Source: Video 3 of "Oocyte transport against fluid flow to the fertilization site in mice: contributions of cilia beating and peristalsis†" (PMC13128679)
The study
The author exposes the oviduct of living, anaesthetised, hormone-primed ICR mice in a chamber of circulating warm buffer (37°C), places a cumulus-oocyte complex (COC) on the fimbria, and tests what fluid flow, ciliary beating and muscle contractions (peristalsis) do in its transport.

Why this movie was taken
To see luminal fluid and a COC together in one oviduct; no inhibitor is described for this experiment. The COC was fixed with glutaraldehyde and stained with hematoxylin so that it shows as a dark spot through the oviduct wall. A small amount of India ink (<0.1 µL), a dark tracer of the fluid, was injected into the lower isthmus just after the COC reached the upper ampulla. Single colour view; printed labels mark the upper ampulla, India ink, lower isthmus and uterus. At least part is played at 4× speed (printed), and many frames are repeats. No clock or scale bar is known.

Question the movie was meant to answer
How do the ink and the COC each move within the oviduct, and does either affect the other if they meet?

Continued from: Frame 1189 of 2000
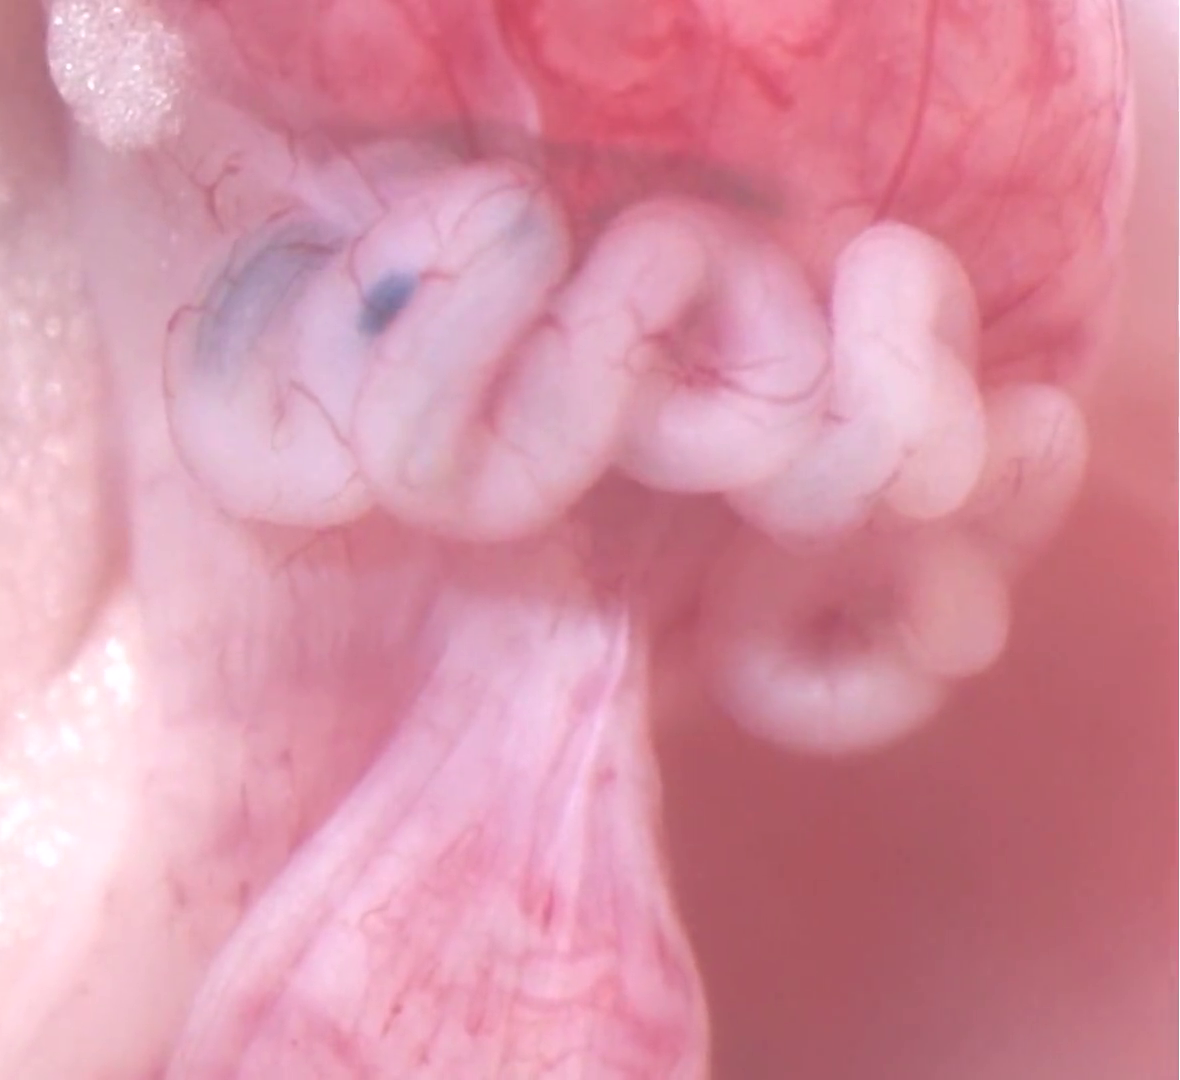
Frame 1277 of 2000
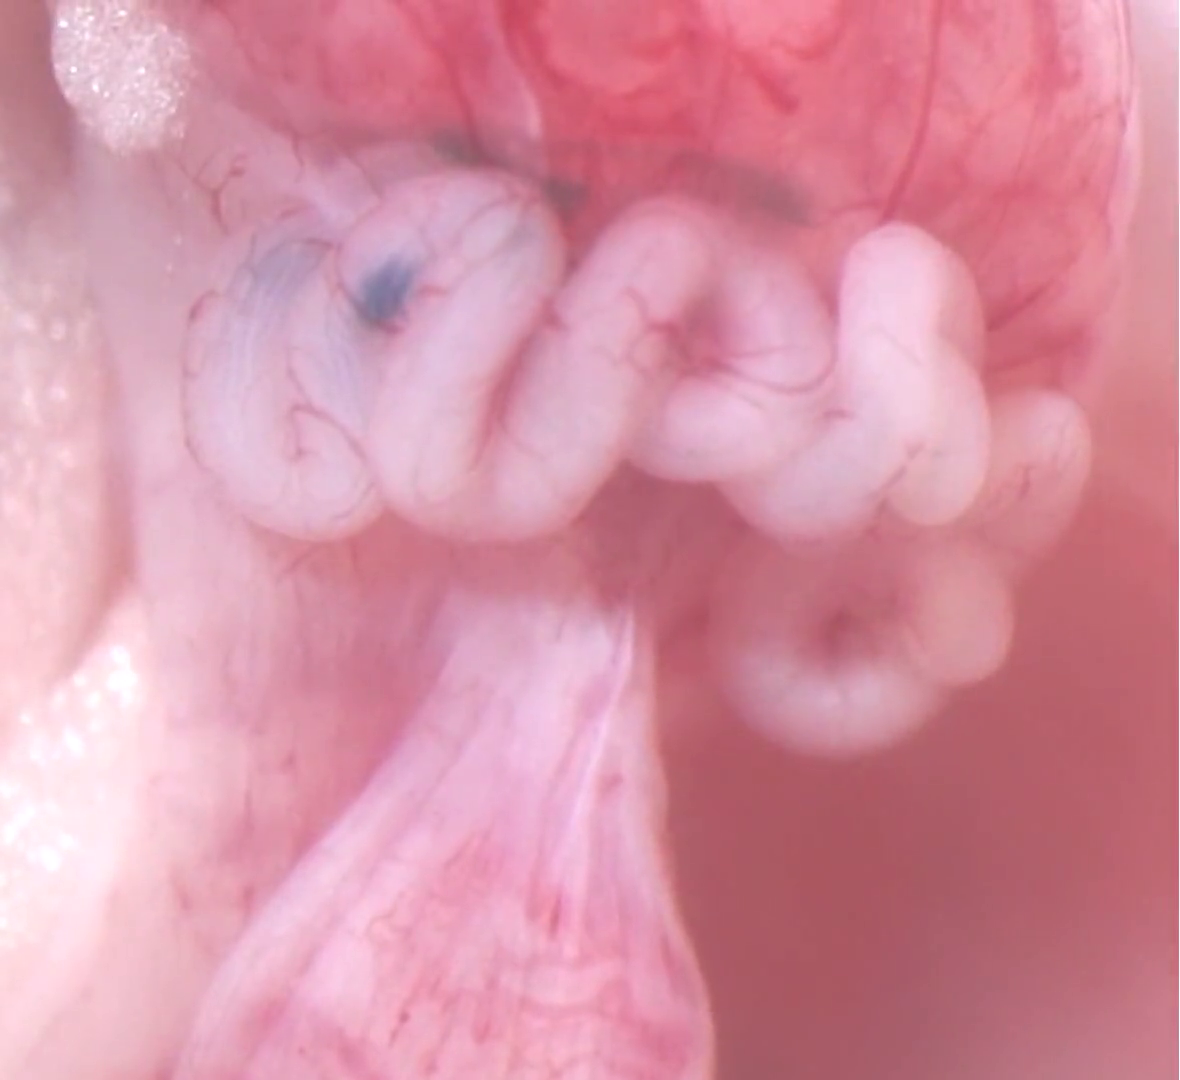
The ampulla appears to discharge its residue to the ovarian side. Ink that had collected toward the ovarian end of the outermost coil fades, and compact dark patches then form in the gap between the coils and the ovary, darkening over the interval. That order strengthens the case for outflow through the infundibulum, probably into the bursal space, and suggests that contractions expel the ink in pulses.

Another weak wash follows behind it. The limb on the COC's uterine side carries grey streaks for much of the interval, then pales, while fine lengthwise streaks show around the COC and in the outer coil. Circular muscle is probably moving dilute fluid along the mucosal folds. The COC keeps creeping the other way: as the coil relaxes to its former shape, the complex lies further into the turn, by roughly a third of its length, so its last advance was not just deformation. Its broader outline may reflect ink around it or a change in coil orientation.

In the isthmus, the rounded bend refills, its ink gathering into a star, holds, then empties abruptly to a few flecks. The central loop shows at most a faint tint, so shuttling continues without clear delivery ovaryward.

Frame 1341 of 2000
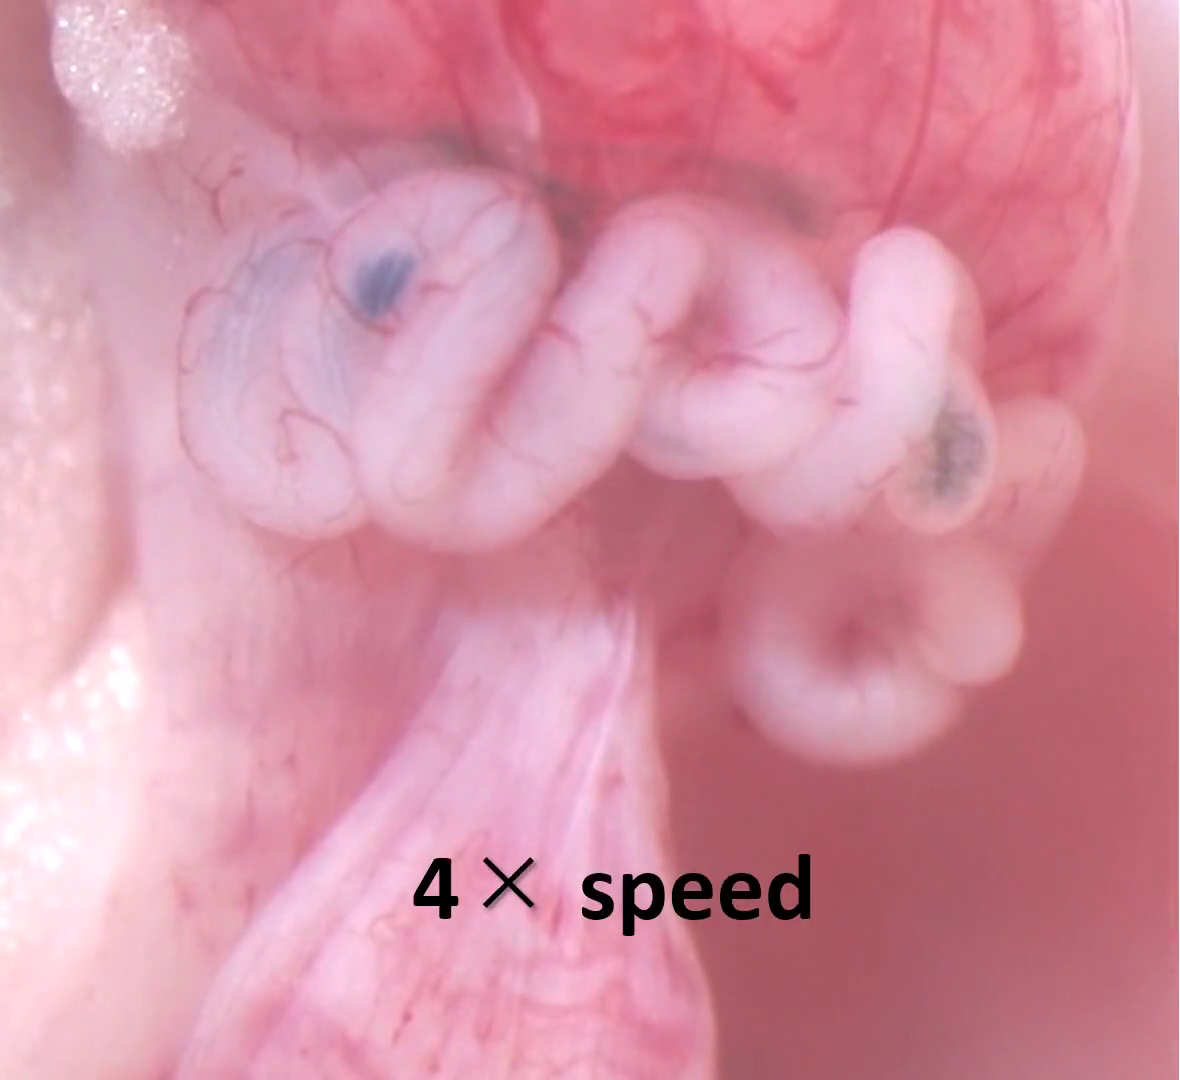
The isthmus refills its rounded bend after a pause, so local shuttling continues. The bend stays nearly clear for more than half the interval. Ink then enters from the border with the upright coil and spreads down into the star-shaped clefts between mucosal folds. As the bend distends, the upright coil beside it looks slimmer. That reciprocal change fits circular muscle squeezing a neighbouring or deeper segment while the bend relaxes, though coil rotation could contribute. The central loop shows at most a faint grey tint, so no clear bolus goes ovaryward. The bend still fills about once per 100 frames, its earlier rhythm, so this is no change in pace; the 4× label fades in during the refill, but the speed has not visibly changed within this interval.

The COC hardly moves within the turn, with faint ink streaks persisting in the outer coil, so the folds still appear to hold it. Beside the ovary, the compact ink patches soften and pale, as expected if discharged fluid is dispersing, probably in the bursal space.

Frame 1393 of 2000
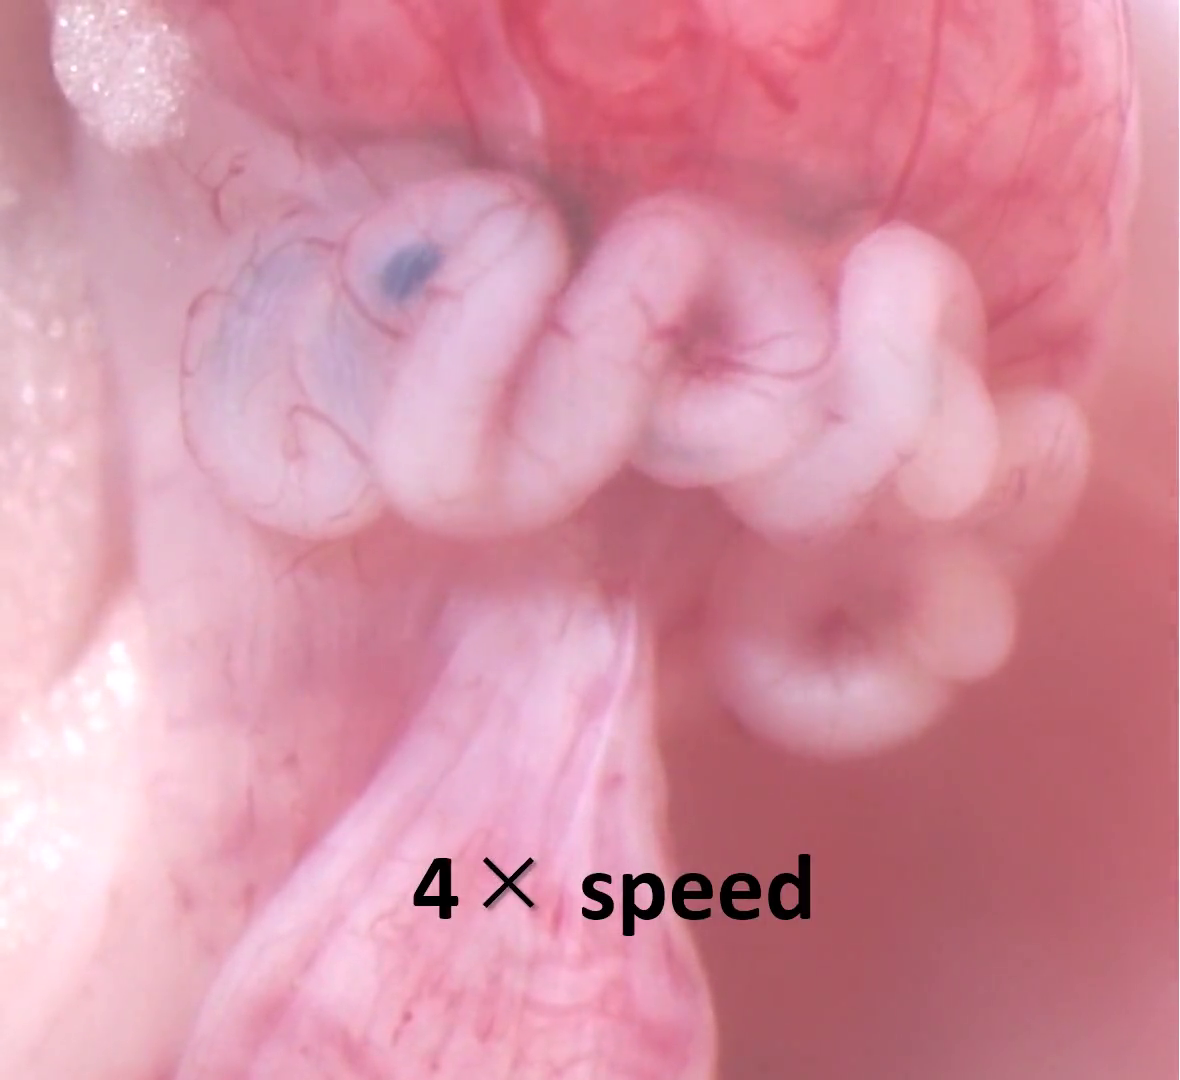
The isthmus runs through a full cycle of shuttling and starts another without delivering ink ovaryward. Its rounded bend empties, refills first along the border with the upright coil, spreads down into the star-shaped clefts between mucosal folds, then empties again. The central loop keeps only a faint grey margin, so the same ink is probably being squeezed into a deeper segment and drawn back as circular muscle relaxes. The quicker rhythm cannot be read as stronger contraction, because the 4× label stays on throughout.

The COC shifts largely with its coil, but it now lies slightly clear of the surface vessel it had bordered and is turned more obliquely, a little nearer the turn toward the uterus. With no ink bolus reaching it, this could be a small cilia-driven advance, but coil rotation could produce the same change. Dilute ink streaks persist in the outer coil, while ink beside the ovary becomes more diffuse, consistent with further dispersal.

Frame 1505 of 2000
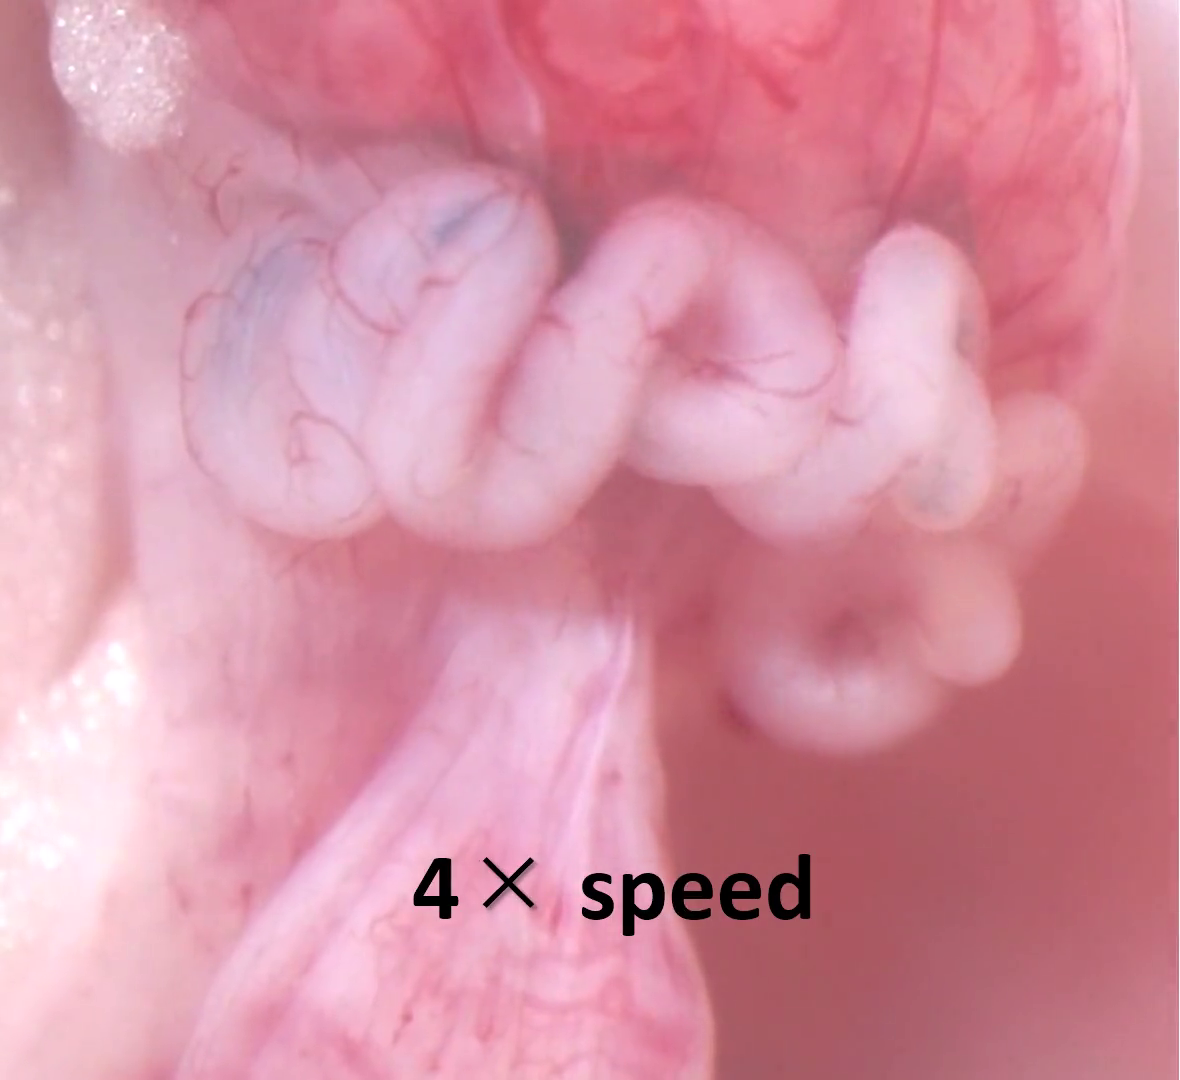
The ampulla keeps moving the COC toward the uterus, through the turn, against the fluid's route. Early in the interval an ampullary contraction sweeps residual ink ovaryward: streaks around the COC's former place clear, and the outermost coil darkens and then empties from its lower end. During that same contraction the COC narrows to a thin, pale streak further into the turn, then creeps on after the coil relaxes. The nearby vessels keep their places, so coil deformation alone does not explain the shift. The COC probably looks narrower because it lies deeper or end-on between folds, although residual ink could mimic part of the streak.

No ink is seen to push it uterus-ward, so ciliary traction on the cumulus is the likeliest driver. Muscle may also reposition it among the folds, since the change in its appearance coincides with the contraction.

The isthmus fills and empties its rounded bend about four times, then begins a faint refill, as expected if its steady rhythm is simply shown at 4× speed. A weak crescent comes and goes in the central loop, perhaps a small ovaryward delivery, but no clear bolus reaches the ampulla.

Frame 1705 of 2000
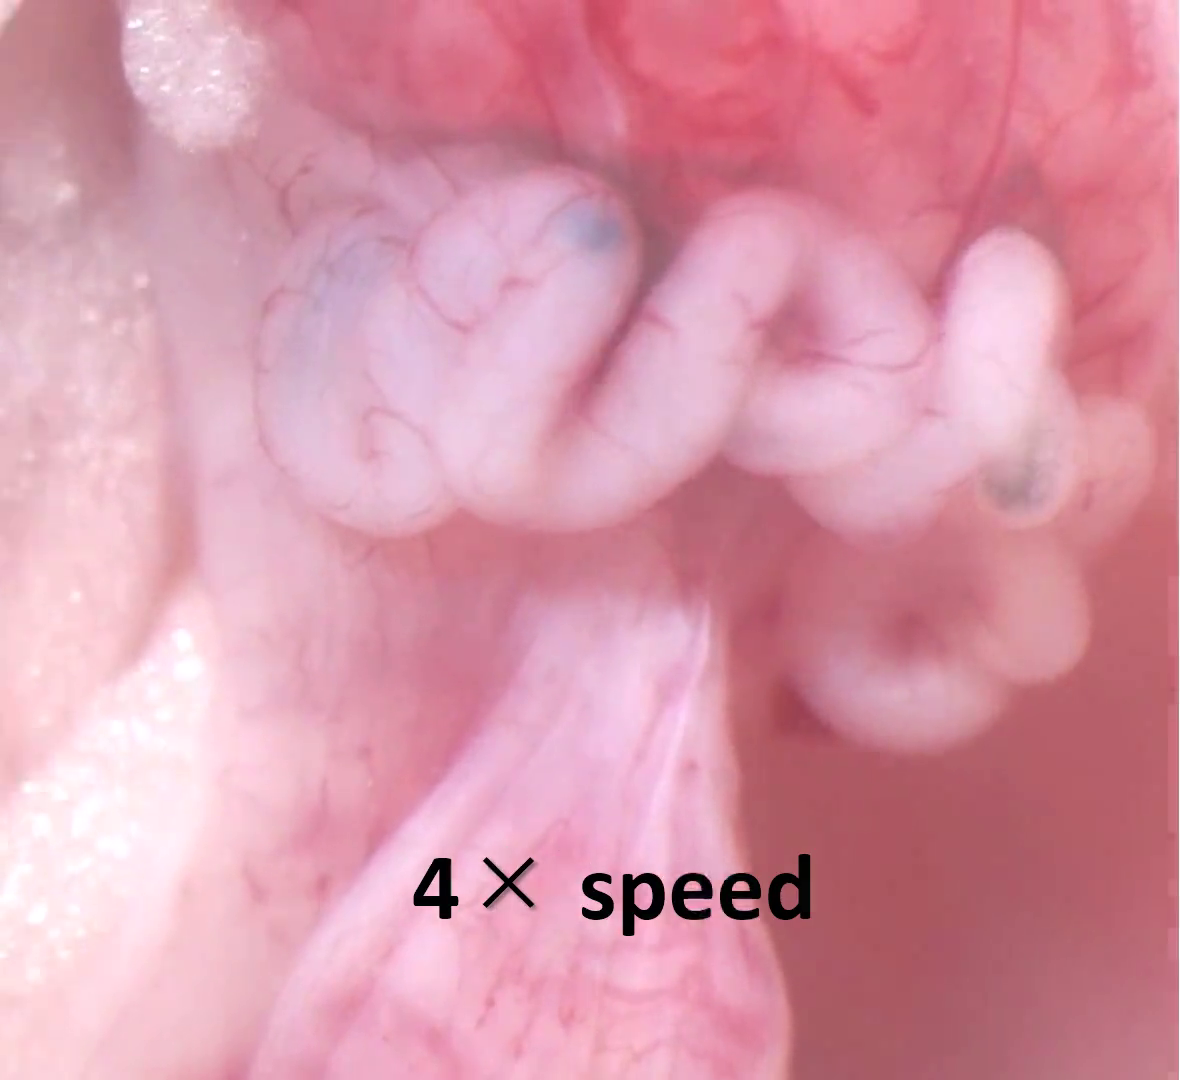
The ampulla has carried the COC further toward the uterus, around the turn to the start of the next limb. The complex again shows as a compact dark spot, now at the outer edge of that turn. Relative to the surface vessels it gains about one of its own lengths, mostly within the first quarter of the interval, and then advances only slightly. The streak can be followed into this spot, which strengthens the case that it was the COC rather than residual ink.

Twice the outermost coil clears from its lower part, leaving its ink at the ovarian end, so ampullary contractions keep washing residue ovaryward. The first coincides with the COC's main advance, yet the COC goes the other way. Cilia pulling on the cumulus remain the likeliest driver, although muscle could help by reshaping the folds.

The isthmus still pulses, filling and clearing its rounded bend about eight times, close to one cycle per 25 frames at 4× speed, while the central loop stays free of a clear bolus. Residual streaks in the outer coil have faded but persist. Egg and fluid therefore show opposite net routes in one tube: ink went ovaryward past the COC, and the COC moved uterus-ward.

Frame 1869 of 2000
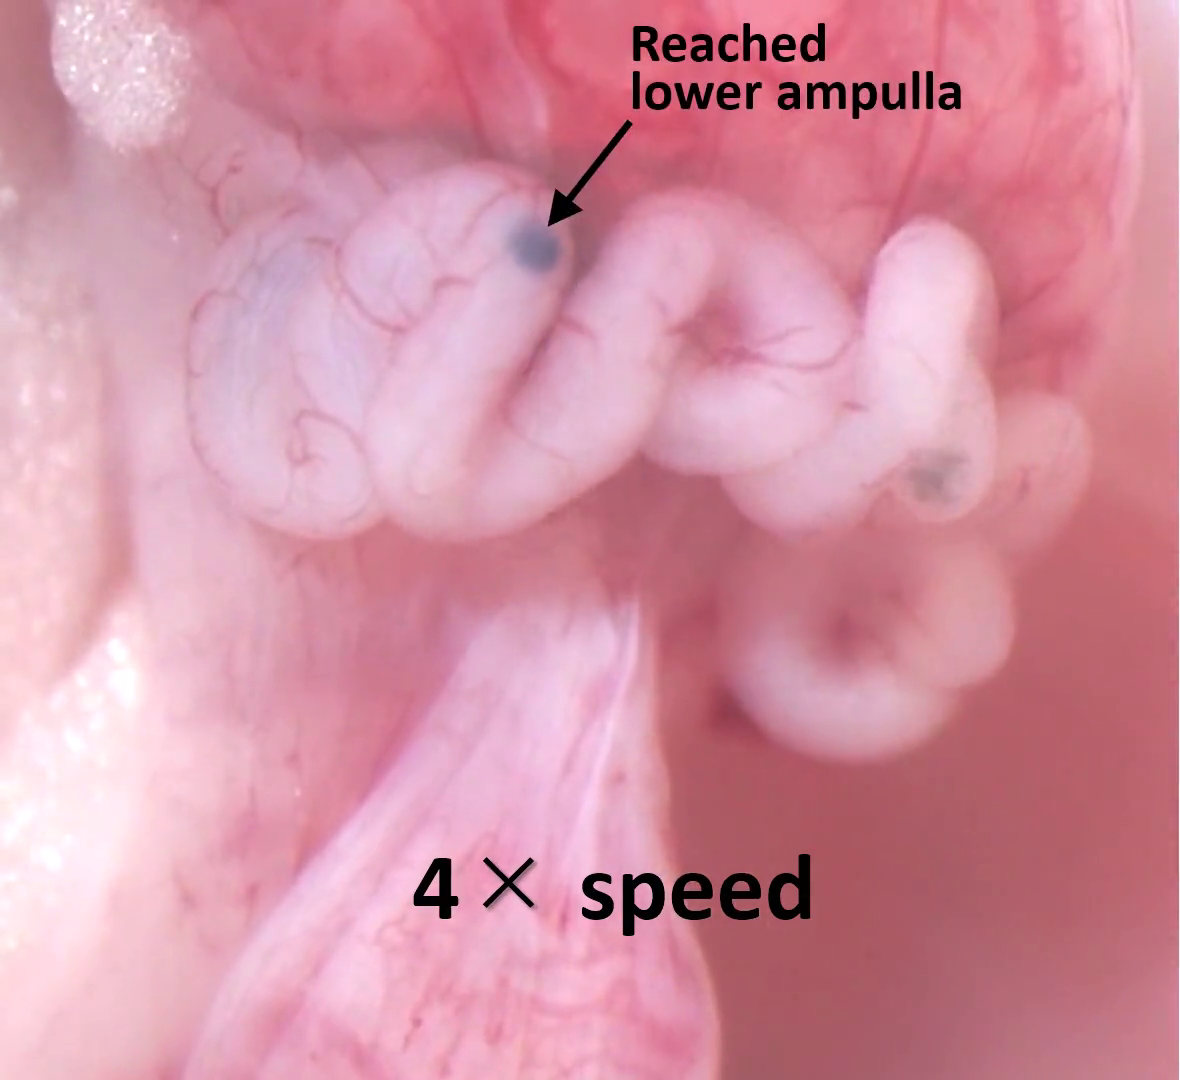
The cumulus-oocyte complex has reached the lower ampulla, as the printed label confirms, completing its passage around the turn against the ink's route. The COC lingers at the crest of the turn for most of the interval, then slips a short way into the limb leading toward the uterus and stays there with little further movement. It now shows as a rounder, darker and sharper spot, probably because it lies closer to the wall facing us. The surrounding vessels show that this is more than tissue shift.

No inked fluid arrives to push it. On the contrary, the outermost coil twice clears from its lower part, as in earlier ovaryward washes, and the second clearing coincides with the COC's slip. Ciliary traction on the cumulus remains the best explanation, though an ampullary contraction may have helped it round the crest.

Meanwhile the isthmus empties and refills its rounded bend repeatedly, about once every 25 frames at 4× speed, yet the central loop stays clear. The COC's advance therefore does not need ink delivery from the isthmus. Residue in the outer ampullary coil thins further.

